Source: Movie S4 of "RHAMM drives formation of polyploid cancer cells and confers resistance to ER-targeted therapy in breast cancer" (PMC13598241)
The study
The authors use fulvestrant-resistant MCF7 human breast cancer cells (MCF7 FulR) and mouse tumours to ask whether the protein RHAMM has a role in polyploid cancer cells (PCCs, DNA content above 4N) and in resistance to oestrogen-receptor-targeted drugs. They compare control cells (shNC) with RHAMM-knockdown cells (shRHAMM).

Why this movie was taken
It is one of the live-cell FUCCI recordings used to follow the cell cycle and division of single cells. It shows control MCF7 FulR shNC cells only, including a large cell that the authors call a PCC. Single panel, fluorescence merged with phase contrast. FUCCI labels nuclei: red (mCherry-Cdt1) in G1, yellow at the G1/S transition, green (mVenus-Geminin) in S/G2/M. A companion FUCCI movie was taken every 30 min; the interval for this one is not stated, and no clock or scale bar is visible in the frames seen. Many file frames are repeats (about 59 distinct of 220).

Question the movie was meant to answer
What does the large cell do over time, and how do its nuclear appearance and FUCCI colour change?

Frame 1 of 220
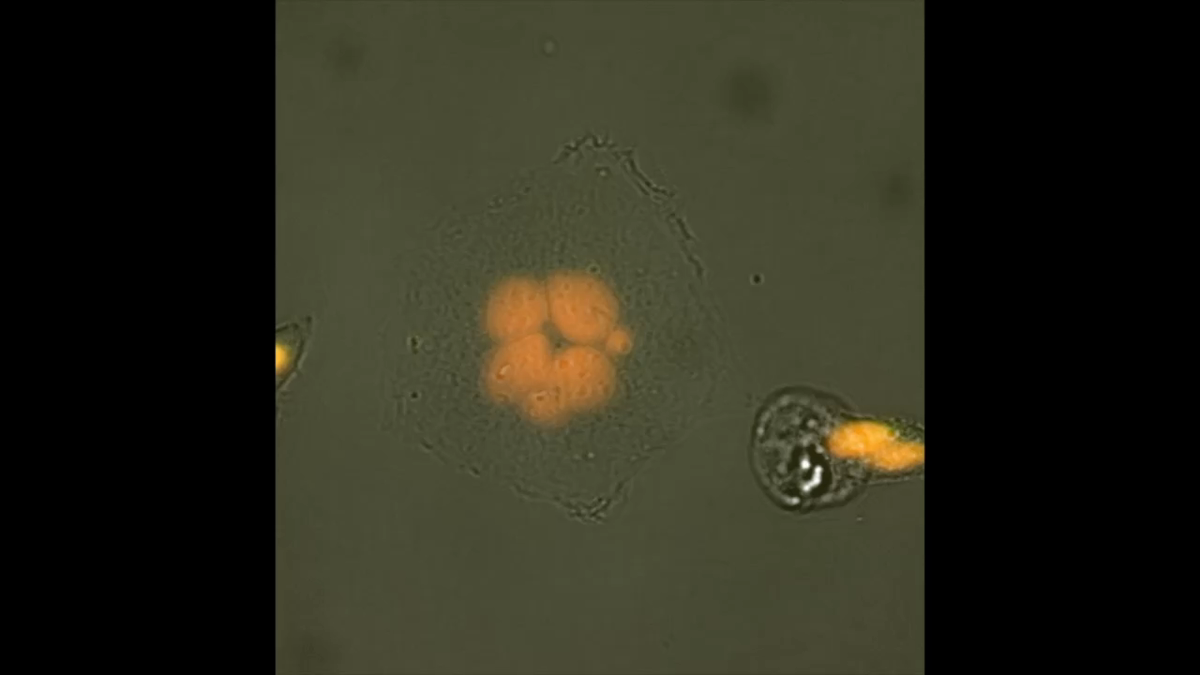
The large cell is a multinucleated MCF7 FulR cell paused between genome duplications. Four or five big nuclear lobes and one much smaller body, probably a micronucleus, sit clustered at the centre of a single broad, thin cytoplasm with ruffled edges. One plane cannot show whether the lobes are separate nuclei or joined. This layout usually follows a mitosis that failed to segregate chromosomes cleanly or finish cytokinesis, though cell fusion could also produce it; the origin precedes the movie. The size and number of nuclei fit the authors' PCC label, but DNA content is not measured here.

FUCCI reads the ubiquitin ligases that drive the cycle. The Cdt1 reporter accumulates in G1 and is destroyed in S phase, while the Geminin reporter builds up through S/G2 and is cleared by APC/C as mitosis ends. Here Cdt1 dominates at similar strength in every lobe, so the nuclei appear to share one G1-like state, perhaps close to G1/S if some Geminin is present. A shared cytoplasm would keep them in step. The smaller neighbours have brighter, more mixed signal, suggesting G1/S.

The movie asks whether this RHAMM-expressing control cell can re-enter S phase, and then whether it divides, re-replicates without division, or stays arrested.

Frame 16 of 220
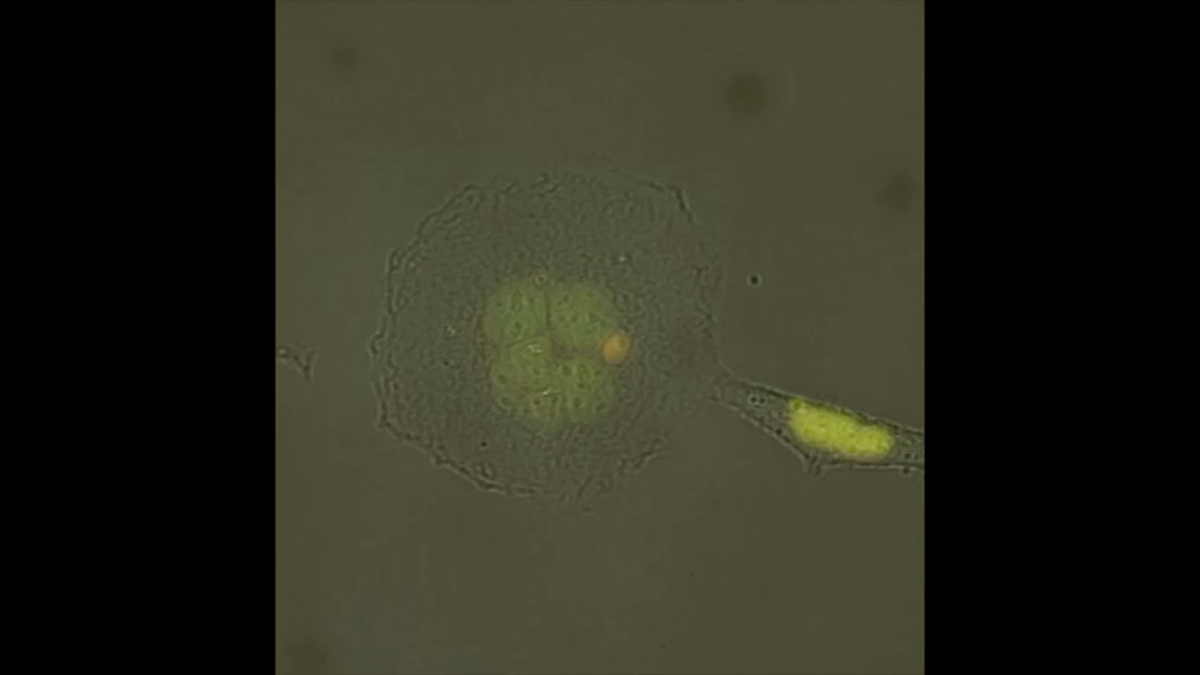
The large cell has left G1 and entered S phase, so its multinucleated state is not a permanent arrest. The Cdt1 reporter holds steady at first, then dims in all the large lobes together and is nearly gone by now, leaving a weak Geminin signal. Loss of Cdt1 reports S-phase ubiquitin ligase activity, and rising Geminin reports that APC/C-Cdh1 has switched off. The matched timing supports one shared cytoplasmic clock. The lobes keep their borders and the cell stays flat, so it has not entered mitosis.

The micronucleus lags, still holding Cdt1 alongside some Geminin. In other cells, micronuclei import proteins poorly and replicate late or incompletely. Here, too little ligase or, if this reporter's destruction depends on replication, too little loaded PCNA could probably spare Cdt1.

The elongated neighbour also shifts toward Geminin, so S-phase entry is not unique to the large cell. FUCCI shows cycle state, but not how much DNA is copied.

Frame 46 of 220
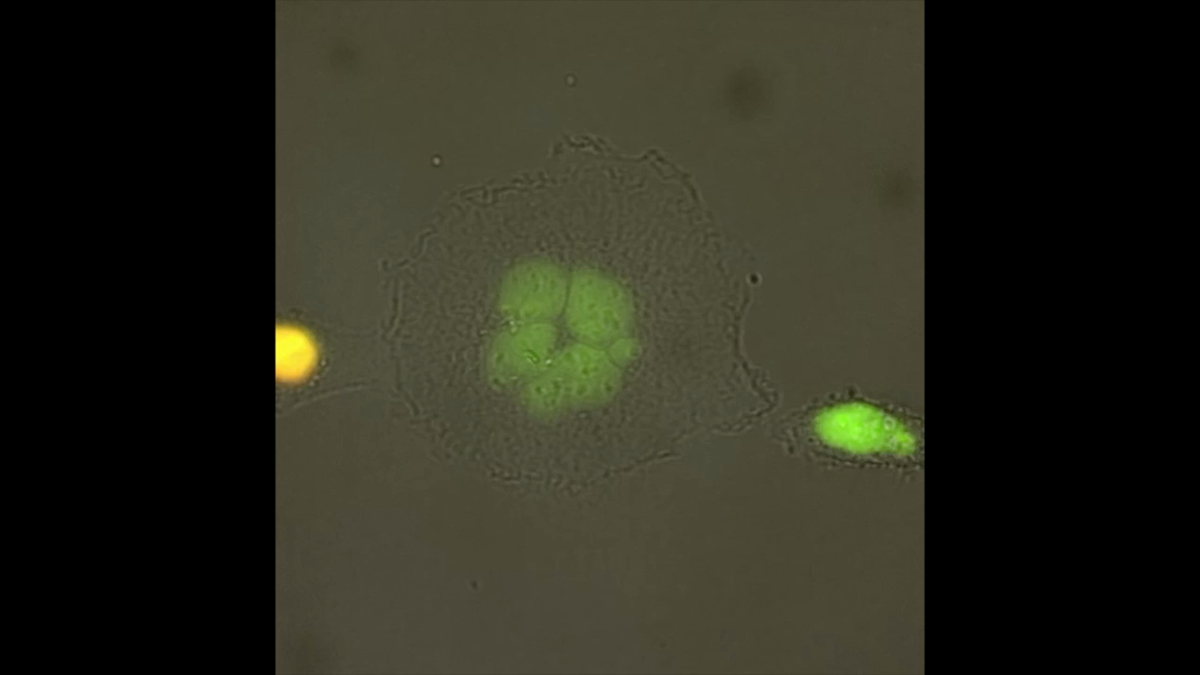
The large cell moves deeper into S/G2 as a unit. Geminin reporter climbs slowly and evenly across its lobes, as expected while APC/C-Cdh1 stays off and synthesis outpaces destruction. The micronucleus loses its leftover Cdt1 early in the interval and then carries Geminin like the lobes, so its lag was a short delay. It can evidently retain nuclear proteins, and Cdt1 destruction eventually reaches it; a brief rupture that let Cdt1 out is possible but was not seen. Whether its DNA is fully copied remains unknown.

Nuclear borders and nucleoli persist and the cytoplasm stays spread with ruffling edges, so mitosis has not begun; FUCCI cannot separate late S from G2.

The elongated neighbour clears Cdt1 quickly, becomes strongly Geminin-positive, and repeatedly touches and leaves the large cell. Its brighter signal probably reflects a thicker nucleus or higher reporter expression, rather than a more advanced cycle. A compact newcomer arriving on the opposite side carries both reporters, consistent with G1/S.

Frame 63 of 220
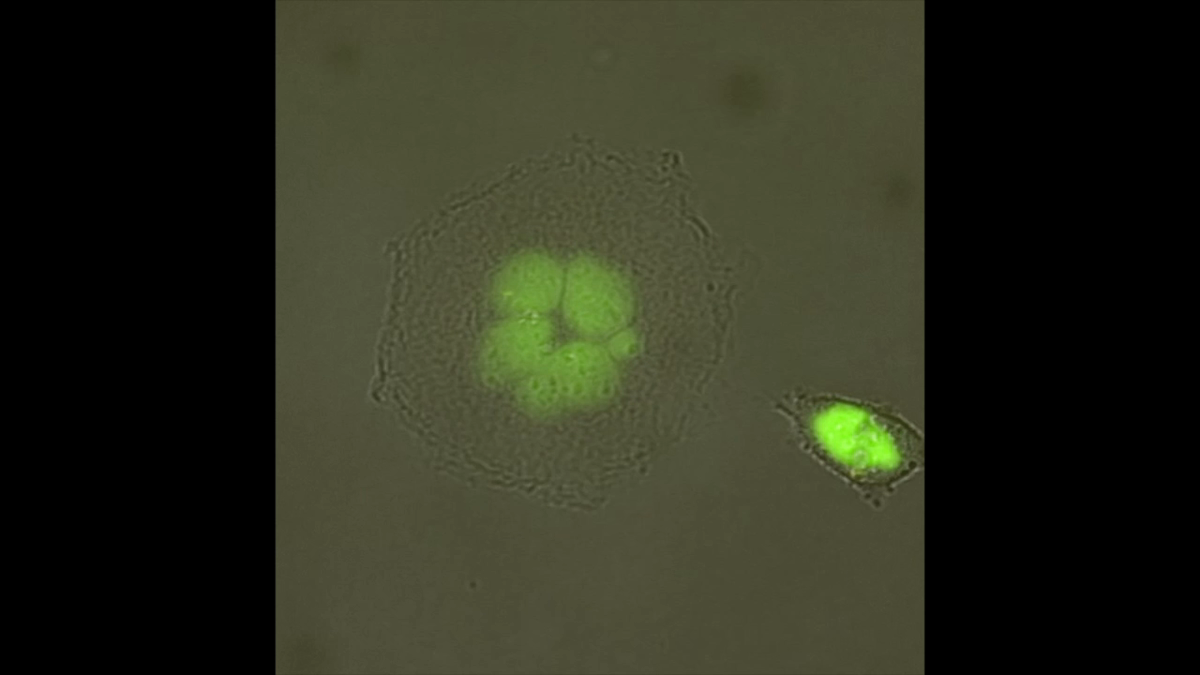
The large cell remains in S/G2 and is still accumulating Geminin reporter. The signal rises modestly and in step across all the lobes and the micronucleus, with no return of Cdt1, so APC/C-Cdh1 probably stays off throughout the shared cytoplasm. The nuclear cluster may also widen slightly, which would fit nuclei growing as they import protein and copy DNA, but flattening or a small focus change could do the same. Nuclear borders and nucleoli persist and the cell does not round up, so there is still no sign of mitotic entry.

Its margin keeps ruffling, extending and retracting on different sides without sustained travel, as expected if actin-driven protrusion continues through interphase. The two-reporter newcomer reaches it with thin processes, then withdraws from view, so its progress into S phase cannot be followed. The Geminin-positive neighbour briefly touches the opposite edge and pulls back, becoming broader but not rounding for mitosis. Neither contact visibly alters the large cell's FUCCI state.

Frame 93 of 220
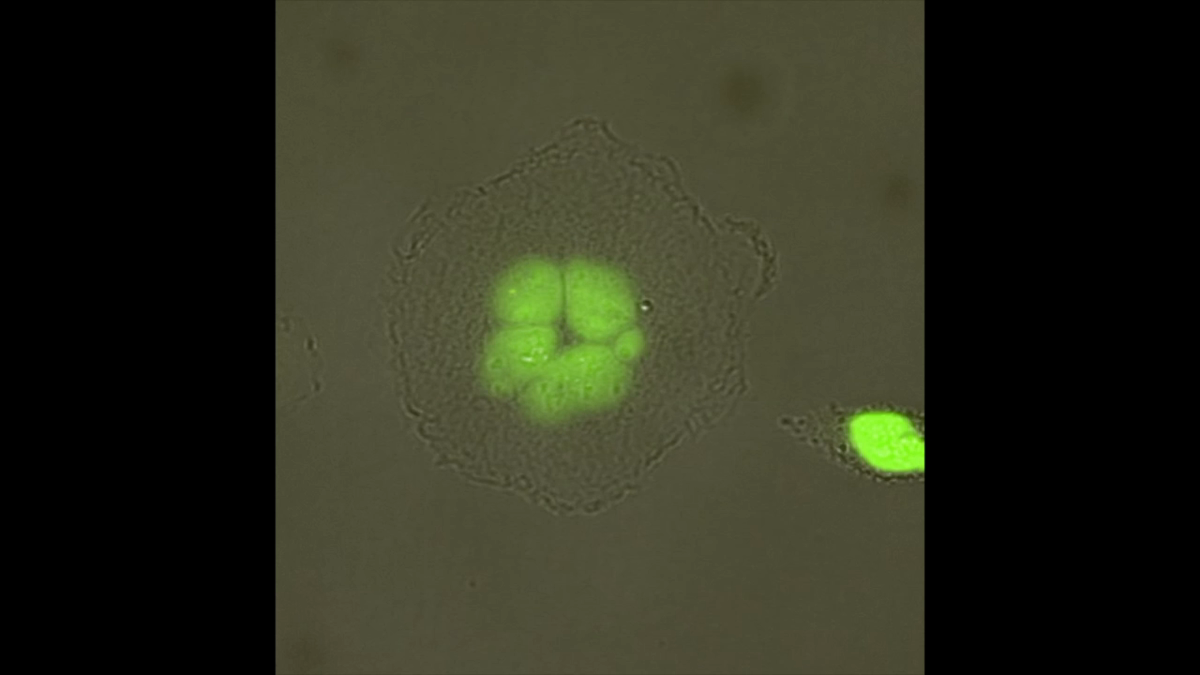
The large cell stays in S/G2 and keeps building up Geminin reporter, now clearly brighter than at the start of the interval and still matched across the lobes and micronucleus. Such a slow, continued rise means synthesis still exceeds destruction, as expected while APC/C-Cdh1 is off. It does not show whether replication is still under way or the cell is now waiting in G2.

The nuclear cluster first loosens, spreading about 7% further as its central gap opens, then draws back to its starting footprint by the end. The early spread continues the earlier widening and could include real nuclear growth, but its quick reversal suggests that flattening and rearrangement contribute much of it. Intact nuclear borders and a flat cell body again argue against mitosis.

The cytoplasm stays spread while local lamellipodia push out and collapse within a few frames, the latest on the side facing the elongated neighbour. That neighbour draws in, then stretches again, and stays strongly Geminin-positive without dividing.

On the opposite side, a cell carrying both reporters briefly returns, then withdraws. If it is the earlier newcomer, it has probably not yet cleared Cdt1, so nearby cells are not synchronised with the large one.

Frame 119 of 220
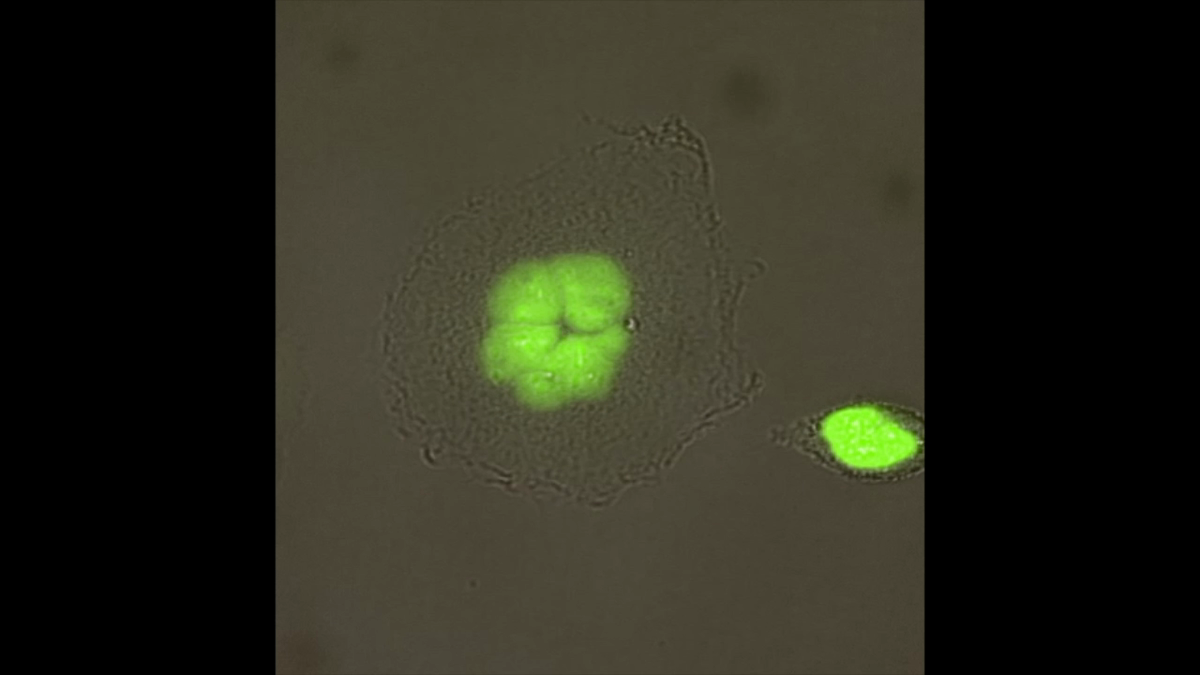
The large cell is still in S/G2, and its nuclei are now packing more tightly together. Geminin reporter brightens by about a third in the lobes without Cdt1 returning, so APC/C-Cdh1 probably remains off. The cluster's footprint shrinks by about a tenth, so part of that brightening comes from thicker or overlapping nuclei; the summed signal still rises by nearly a fifth, so reporter is also accumulating. The gap at the centre of the cluster narrows, and the micronucleus tucks between two lobes until its outline is hard to separate. Microtubule motors pulling the nuclei toward shared centrosomes could do this, though nuclear rotation or overlap would look similar; fusion is not shown. The lobes keep their borders and the cytoplasm stays spread, so this is not mitotic rounding.

The Geminin-positive neighbour attaches to the large cell by a thin process. The large cell's margin is drawn into a point with inwardly curved sides, which suggests tension across an adhesion, until the link releases. The two-reporter cell again comes and goes opposite. Neither neighbour divides in view.

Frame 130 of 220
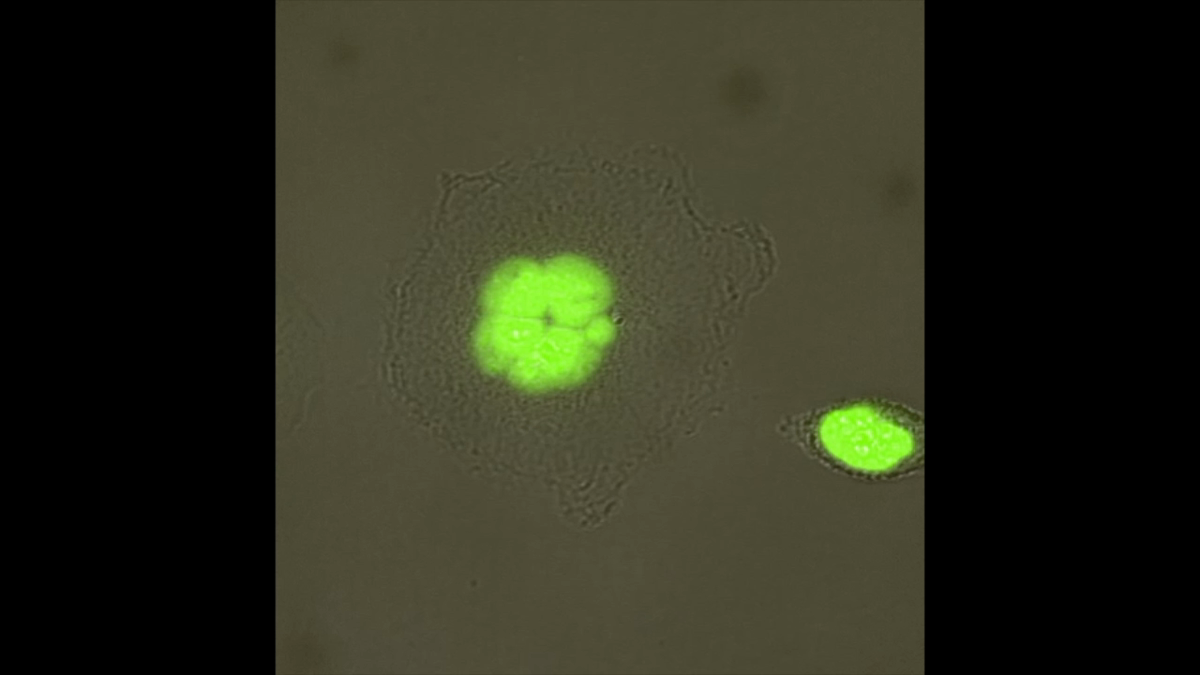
The large cell is probably nearing the end of S/G2: Geminin reporter now rises faster than before in all lobes and the micronucleus, while the nuclear cluster draws into a smaller, rounder group. Cdt1 does not return, so APC/C-Cdh1 presumably remains off. Nuclei becoming thicker as they pack around the centre would concentrate the signal, so the jump need not be all new protein. The whole background also lifts, so part may be imaging.

The micronucleus rounds out again beside its larger neighbours with a clear border, which argues that its earlier tucking-in was overlap rather than fusion. A faint haze now surrounds the cluster; it could be cytoplasmic Geminin or out-of-focus glow, but the sharp lobe borders argue against envelope breakdown.

The margin loses its drawn-out point and sends new lamellipodia from other sides, so the cell is still spread and adherent, not yet rounding. The Geminin-positive neighbour stays undivided.

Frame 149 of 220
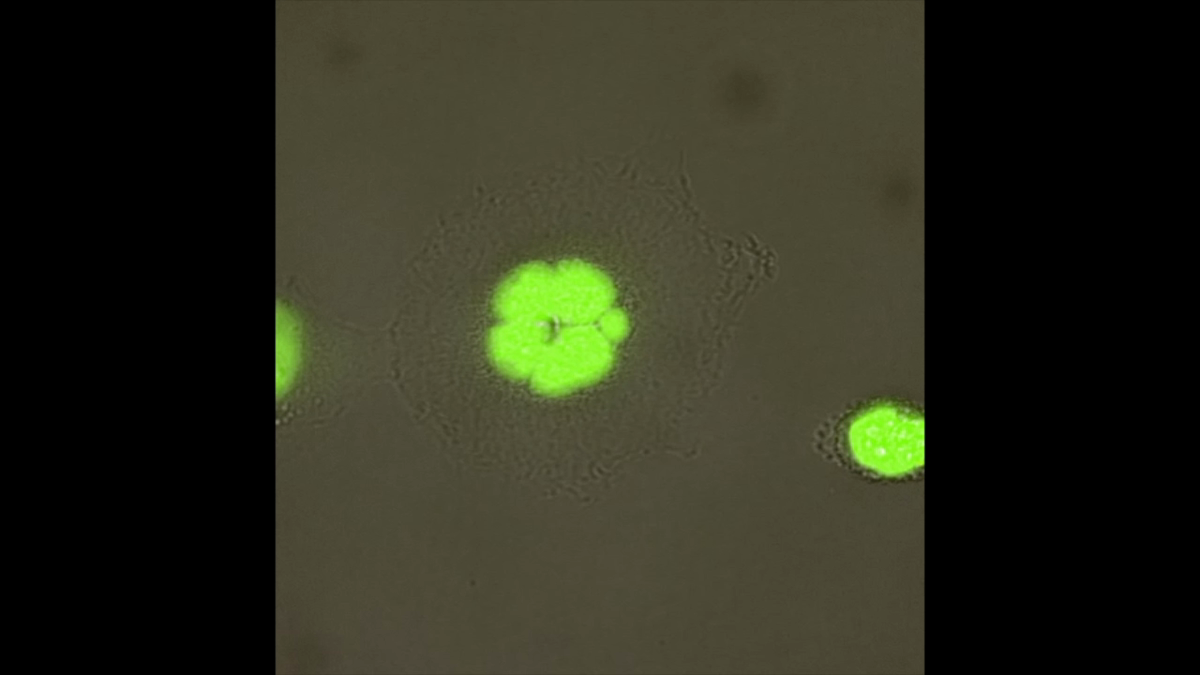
The large cell stays in S/G2 with Geminin reporter still accumulating, so APC/C-Cdh1 has probably not switched back on in any of its nuclei. The rise is again shared by every lobe and the micronucleus, but the signal is now close to the display's limit, which hides further increase and nuclear texture.

The nuclei shift against one another: the central gap closes as the lobes press together, then reopens in the latest frame with cytoplasm between them. This reversal supports packing or overlap rather than fusion, probably driven by motors and cytoskeleton around the nuclei. The borders stay sharp and the margin keeps ruffling on a spread cell, so mitotic entry is still not evident.

The elongated neighbour shortens and becomes more compact, yet its nucleus remains intact. Opposite, a cell with Geminin but no obvious Cdt1 reaches the large cell; if it is the earlier two-reporter visitor, it has since entered S phase.

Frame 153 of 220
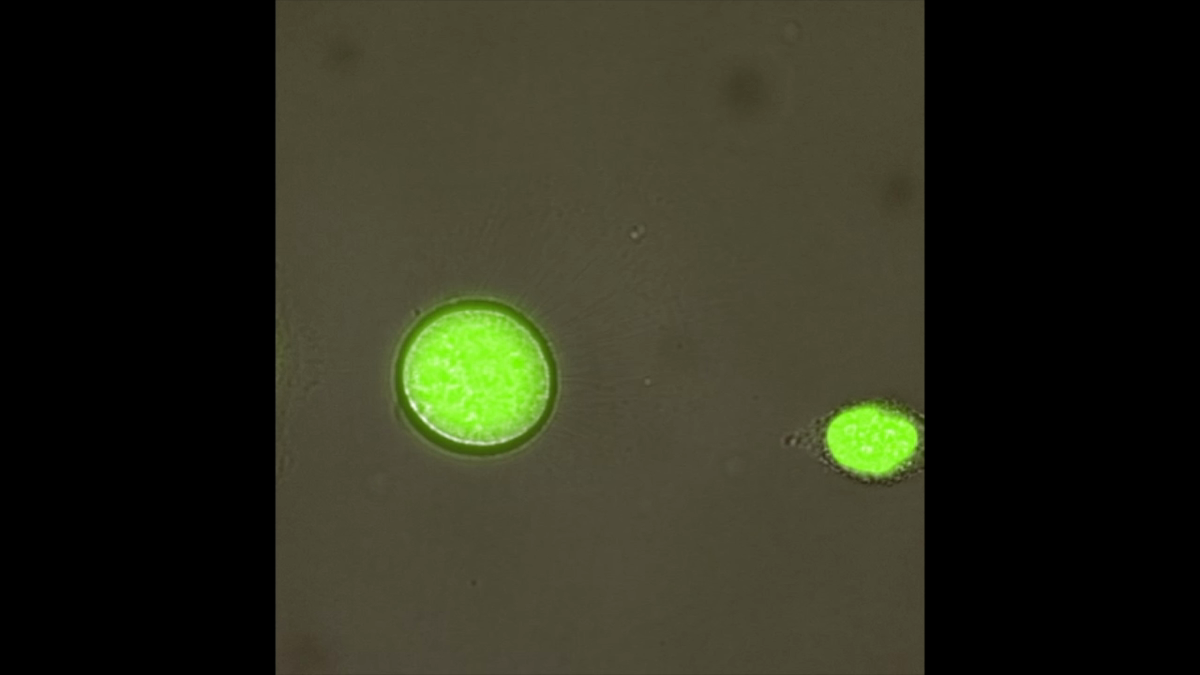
The large cell has entered mitosis, and all its nuclei have gone in together. Within one recorded step the broad, flat cell pulls into a smooth sphere. The lobes and micronucleus lose their borders, and Geminin reporter fills nearly the whole cell body, as expected when nuclear envelopes break down and release it into a common cytoplasm. CDK1-cyclin B spreading through that cytoplasm probably triggers every nucleus at once, which settles that the cell was not arrested in G2.

Fine retraction fibres radiate across the former footprint, mainly on one side, so adhesions there persist while actomyosin tension and swelling pressure probably round the body up off-centre. The fibres and smooth, unblebbed surface favour mitosis over dying detachment.

Geminin remains high, so APC/C has probably not yet begun clearing it and the cell is likely before anaphase. Chromosomes and spindle poles cannot be resolved. The elongated neighbour keeps an intact, Geminin-positive nucleus.

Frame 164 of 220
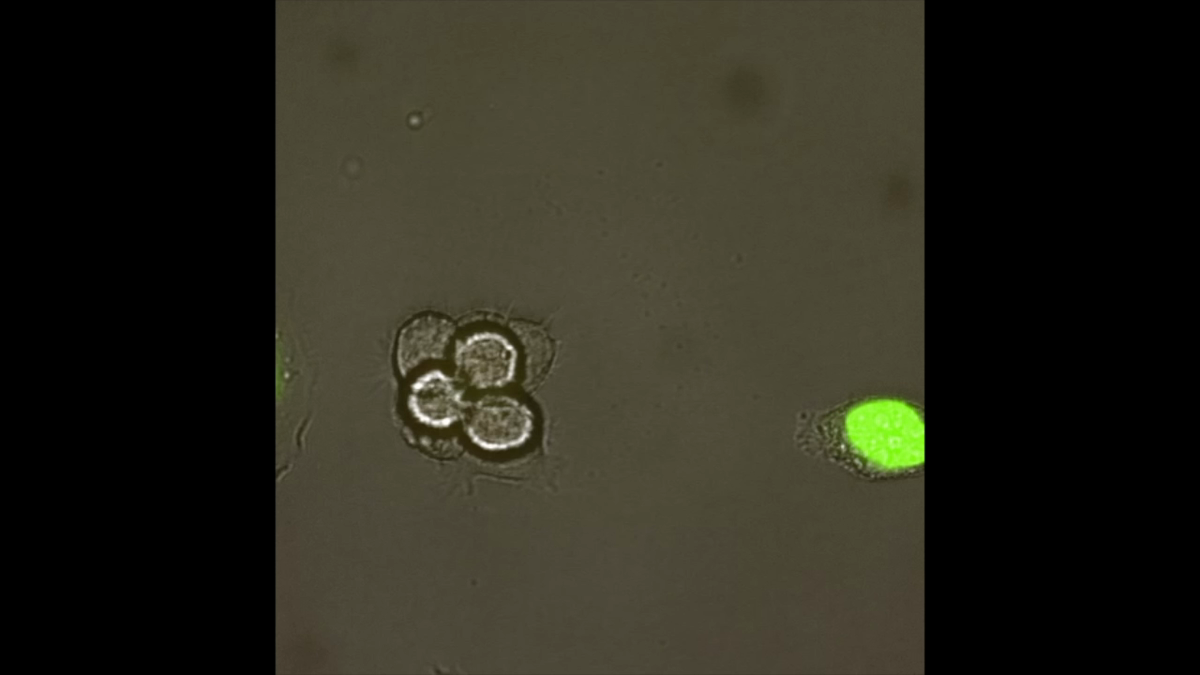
The large cell has left mitosis by attempting to divide several ways at once. It stays round for three recorded images, while a branched figure sharpens across its middle, probably chromosomes aligned on joined metaphase plates between more than two spindle poles. Extra centrosomes, common in multinucleated cells, could build such a spindle, though poles are not labelled here.

Geminin reporter already dims before any furrow appears, although the sphere keeps its size, so APC/C has probably begun clearing it; a focus change could add to this. In the next recorded step Geminin vanishes and the sphere becomes a cluster of about five or six lobes, three of them rounded and bright in phase contrast. The neighbour keeps its Geminin, so the loss is not an imaging failure. Satisfaction of, or slippage through, the spindle checkpoint would let APC/C destroy Geminin and allow furrows to form between the poles. Fragmentation by cell death is an alternative, but the preceding branched figure and mostly smooth lobes favour multipolar cleavage.

The lobes still touch and overlap, and at least two seem joined by a narrow neck, so complete separation is unproven. Nuclei and returning Cdt1 are not yet evident; chromosome shares are probably unequal.

